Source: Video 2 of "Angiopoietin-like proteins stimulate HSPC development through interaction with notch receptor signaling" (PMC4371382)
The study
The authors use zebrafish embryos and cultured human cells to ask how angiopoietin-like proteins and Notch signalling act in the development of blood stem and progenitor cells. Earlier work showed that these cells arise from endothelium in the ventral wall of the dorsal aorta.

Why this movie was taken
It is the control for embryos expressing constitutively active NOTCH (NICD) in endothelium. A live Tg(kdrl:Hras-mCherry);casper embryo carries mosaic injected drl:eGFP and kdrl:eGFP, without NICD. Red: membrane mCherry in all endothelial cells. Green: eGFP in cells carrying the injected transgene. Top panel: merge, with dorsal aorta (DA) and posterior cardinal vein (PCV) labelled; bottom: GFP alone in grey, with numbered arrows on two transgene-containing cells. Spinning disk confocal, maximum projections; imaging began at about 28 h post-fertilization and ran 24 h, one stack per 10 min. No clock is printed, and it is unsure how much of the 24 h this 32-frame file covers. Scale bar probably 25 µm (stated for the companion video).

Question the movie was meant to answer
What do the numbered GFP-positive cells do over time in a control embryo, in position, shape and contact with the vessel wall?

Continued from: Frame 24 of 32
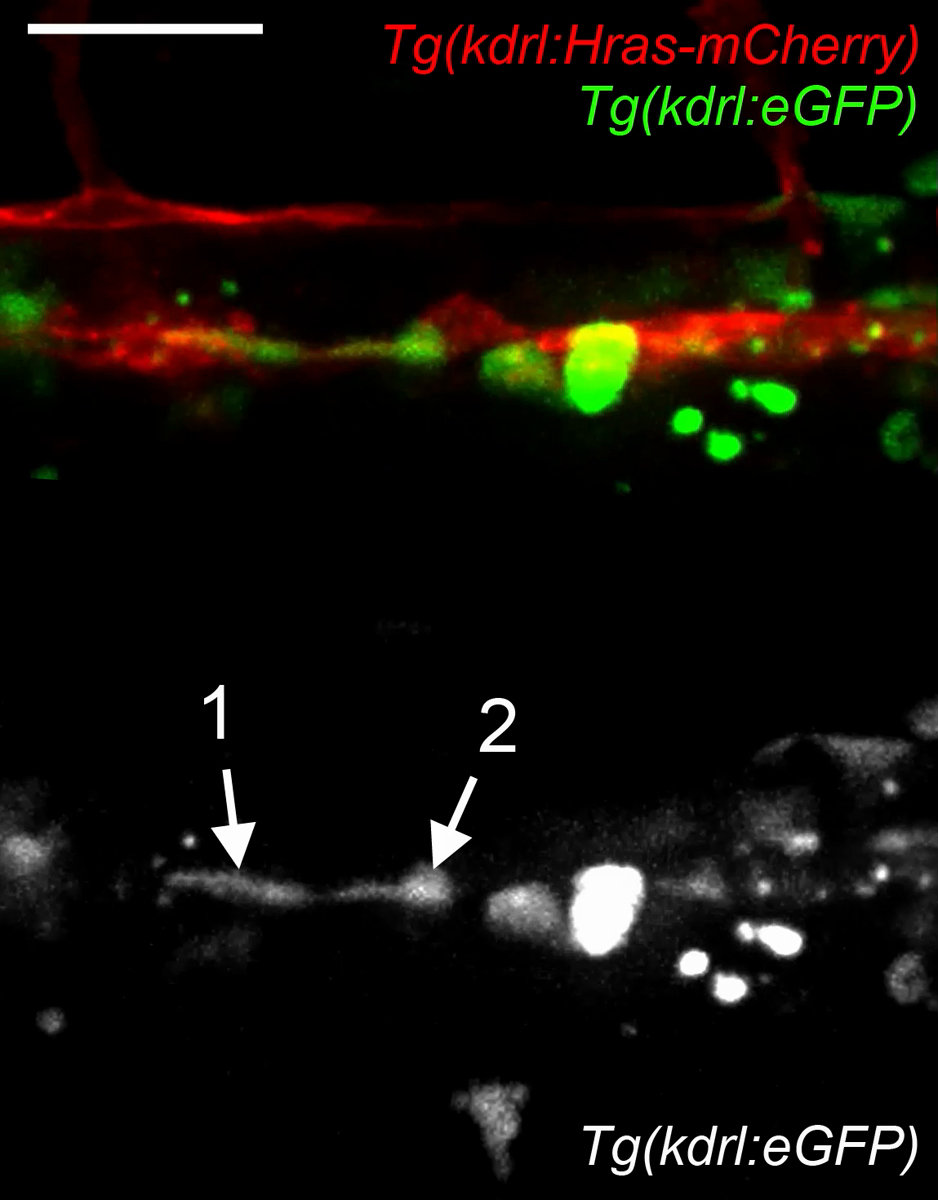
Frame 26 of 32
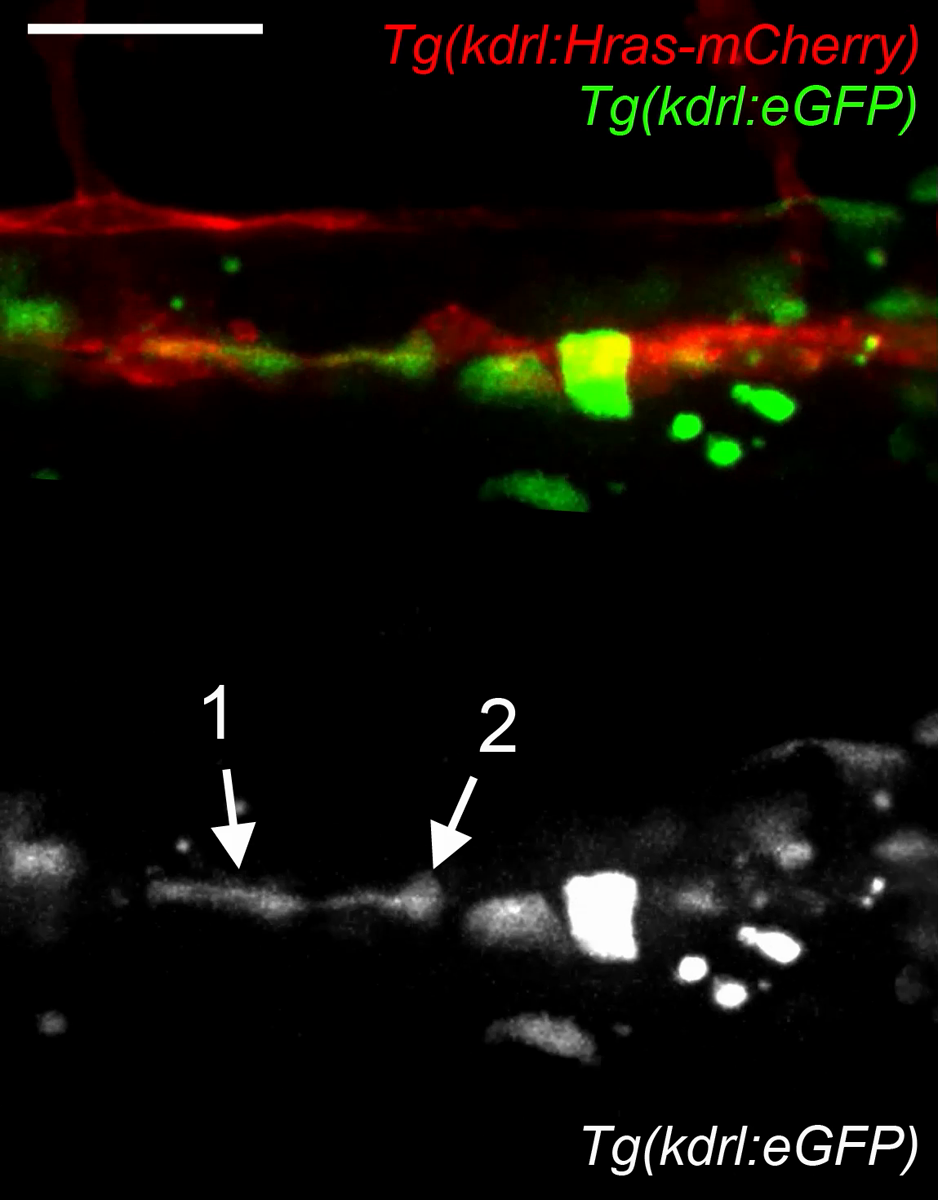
Cell 2 does not carry its bunching further. The knob at its end facing the dimmer neighbour becomes less prominent and the cell settles into a tapered strip with a slightly thickened end, still in line with the aortic floor. This weakens my suggestion of early emergence; a modest, reversible shift of cytoplasm within an attached endothelial cell now fits better. Cell 1 stays flat.

The dimmer neighbour spreads toward cell 2 again, narrowing the gap. The bright cell broadens its top into a flat edge at the floor, first tapering toward the vein, then becoming blocky with a blunt base. Its top still overlaps endothelial mCherry, so it probably keeps wall contact while its cortex and adhesions remodel.

The irregular ventral cell goes from a tailed to a lobed form, and an elongated cell then lies closer to the aorta. If they are one cell, this supports amoeboid migration of a blood cell, probably a leukocyte, rather than a cell released from the floor.

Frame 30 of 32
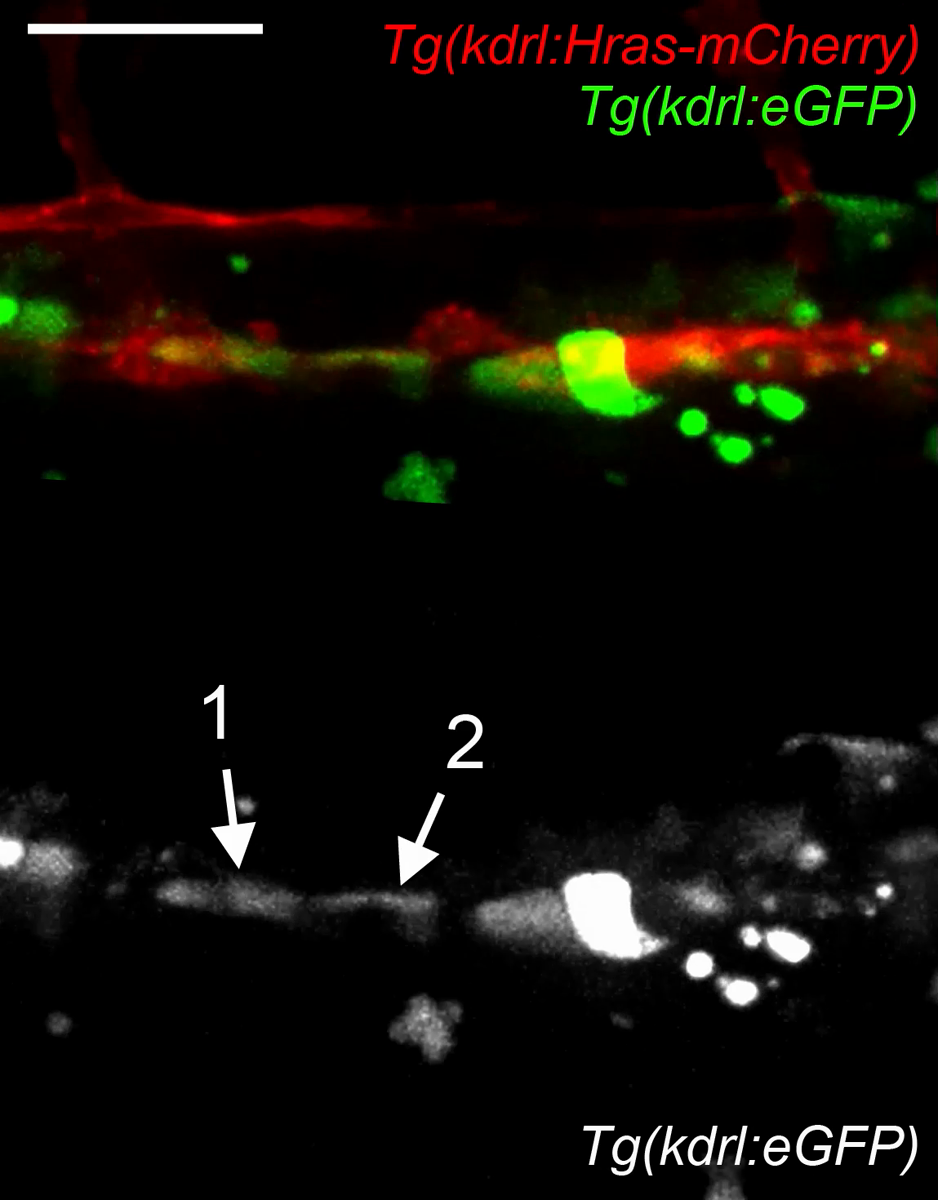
The bright cell makes another directed protrusion from its venous side while its top stays at the aortic floor. Its base first leans away from cell 2, so the block becomes slanted over several frames, and by the last frame a short pointed extension reaches from the base toward the stationary round bodies. Its top still overlaps endothelial mCherry, so actin is probably driving a new front while some wall adhesion is retained, as in the earlier extension that withdrew. In other zebrafish embryos, cells in endothelial-to-hematopoietic transition extend and bleb on the venous side for hours before release, and took on average about 5.5 hours to exit once cup-shaped (PMC6105311). Repeated protrusion without release is therefore compatible with a slow emergence, but does not prove one.

The dimmer neighbour closes its gap with the bright cell and holds a tapered wedge pointing toward cell 2, though projection cannot prove contact. About 4 µm now separates it from cell 2.

Cell 2's thickened end shrinks, swells briefly once more, then flattens into a thin strip with a faint underside, strengthening the reversible reading. Cell 1 stays elongated and in line with the floor, but the half nearer cell 2 becomes broader and patchy, taking the strip from about 2 to 3 µm thick; this may be a modest shape change or a second cell overlapping it.

The ventral cell, if the same one, rounds and becomes lobed again while travelling beneath cell 2, further supporting amoeboid migration.

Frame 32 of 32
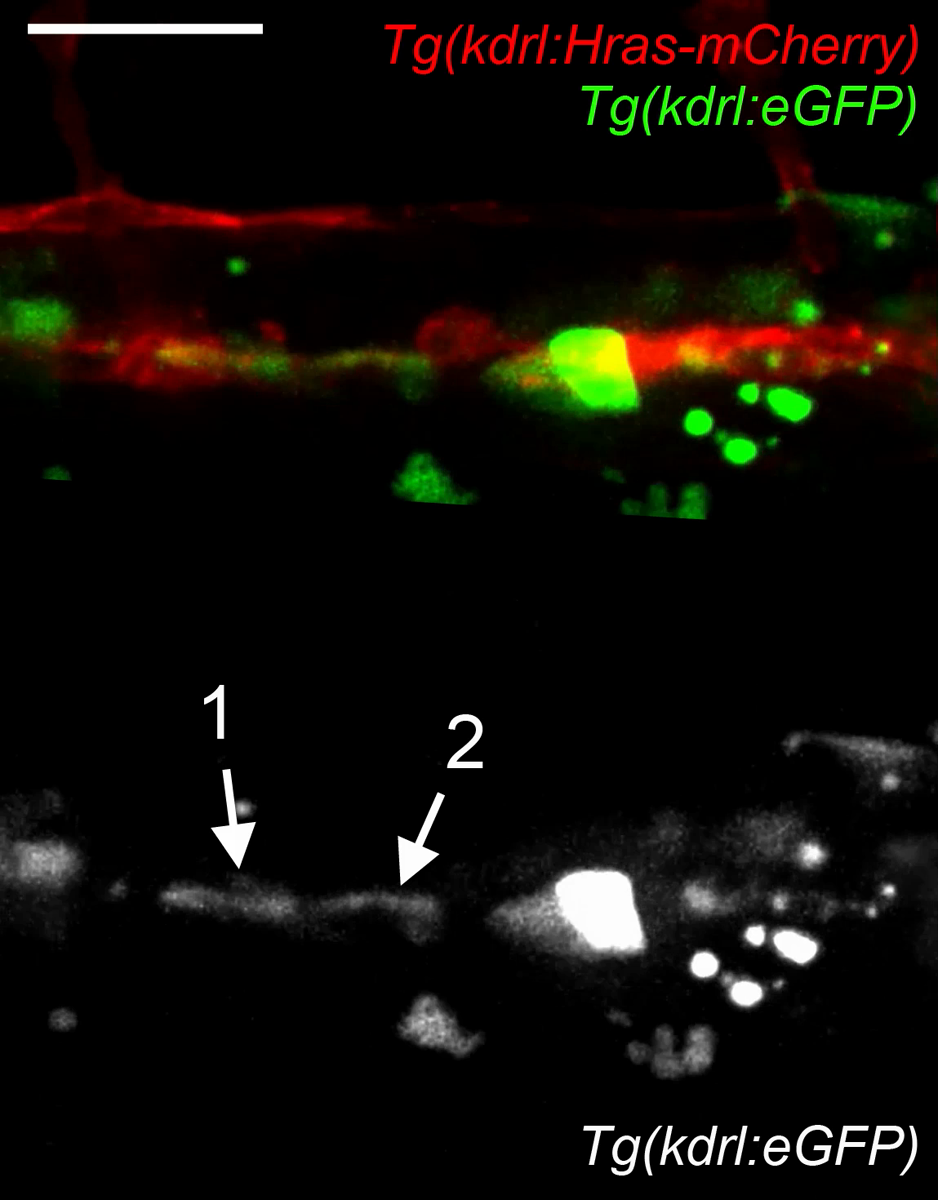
Cells 1 and 2 remain elongated and in line with the aortic floor to the end. Cell 1 is briefly broader and patchy in the half nearer cell 2, then thins a little in the last frame. Cell 2 keeps only a faint underside, and a clear gap of about 5 µm now separates its end from the dimmer neighbour that it once overlay. Neither numbered control cell shows sustained rounding or leaves the wall in these frames. That fits ordinary attached endothelium, although hemogenic cells that had not yet started to emerge could look the same, and the time covered is uncertain.

The bright cell retracts its pointed extension within one frame, then broadens its top toward cell 2, still overlapping endothelial mCherry. The dimmer neighbour shortens to a narrower wedge, partly because the bright cell now overlaps it. This is another reversible protrusion, probably actin-driven and then pulled back by cortical contraction, without release.

Beneath cell 2, the ventral cell compacts and then extends a tail, while a second, elongated cell arrives from farther ventrally and becomes multilobed. Both are probably leukocytes. With two present at once, my earlier linking of sightings into one cell is less secure.

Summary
In zebrafish, earlier work showed that Notch-dependent hemogenic cells in the aortic floor bend or round up and leave toward the vein. Here, without added NICD, numbered cells 1 and 2 stay elongated and aligned with the floor. Cell 2 draws back the end above its dimmer neighbour between frames 17 and 18 (about 16 to 13 µm long), gathers that end into a small knob at frame 24, and flattens again by frame 30. Cell 1 thickens slightly and becomes patchy from about frame 28.

Two unnumbered GFP-positive cells beside cell 2 are far more active. The bright one is a wedge at frame 1, nearly round at frame 9, protrusive at 12, compact at 16 and 20, blocky at 26, and extends then retracts a point at 30–32. Its dimmer neighbour also stretches and shortens. Actin protrusion alternating with cortical contraction probably drives both; neither visibly leaves. Beyond them, a floor bulge without obvious GFP arches into the lumen at frame 10 and collapses between frames 22 and 23. Irregular cells, probably leukocytes, pass beneath the aorta, especially from frame 24.

If every 10-minute stack is shown, the movie covers about 5 hours (frame 9 at 1 h 20 min, frame 24 at 3 h 50 min), but this is unconfirmed.

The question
The numbered control cells remain elongated and in line with the aortic floor. Cell 1 changes little; cell 2 shortens and bunches one end, and the bunching reverses (frames 17–30). Both shift about 6 µm away from the bright cell, but the nearest intersegmental vessel shifts about 5 µm the same way, so most of this is tissue movement. Neither cell shows sustained rounding, division or exit. In the companion NICD movie, by contrast, a numbered cell appears above the floor by about frame 9, rounds up and is gone from that place by frame 14.

The movie answers clearly for shape and position within these frames, and partly for wall contact, because projections cannot show junctions. Frames 1, 17, 18, 24 and 32 show it best. It cannot say whether these cells are hemogenic or would emerge later: in other embryos, imaged from 48 hours, cells took about 6.5 hours on average to go from flat to cup-shaped and about 5.5 hours more to exit (PMC6105311). Two cells in one control embryo, set against one NICD embryo, do not establish what Notch does.

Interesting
1. The bright cell repeatedly rounds and protrudes without release. The cycling is clear; its meaning is not. Emerging cells elsewhere bleb and extend for hours while attached (PMC6105311), and one type stays round to oval rather than bending (PMC11136496), so it could be a slow emergence. It could also be a motile cell lodged under the endothelium. A runx1 reporter, junction and actin reporters, and longer tracking in three dimensions would separate these.

2. The tissue seems to stretch. The two intersegmental vessels end roughly 4–6 µm farther apart (if the bar is 25 µm), and the aorta near cells 1 and 2 deepens from about 12 to 14 µm. Trunk growth, vessel widening or slow tilting of the embryo could each contribute; I am moderately sure of the shifts. Somite landmarks and full stacks could test this.

3. An mCherry-positive dome without obvious GFP bulges about 5 µm into the aortic lumen near cell 2. Its lower part narrows from about 14 µm (frames 9–15) to 10 µm (frames 26–32), so it looks rounder at the end. With the collapsing arch farther along, this means unmarked floor also remodels in the control. Either could be an endothelial cell changing shape or beginning emergence, a blood cell contacting the wall, or a fold. My confidence in identity is low; optical sections with junction and runx1 markers would help.

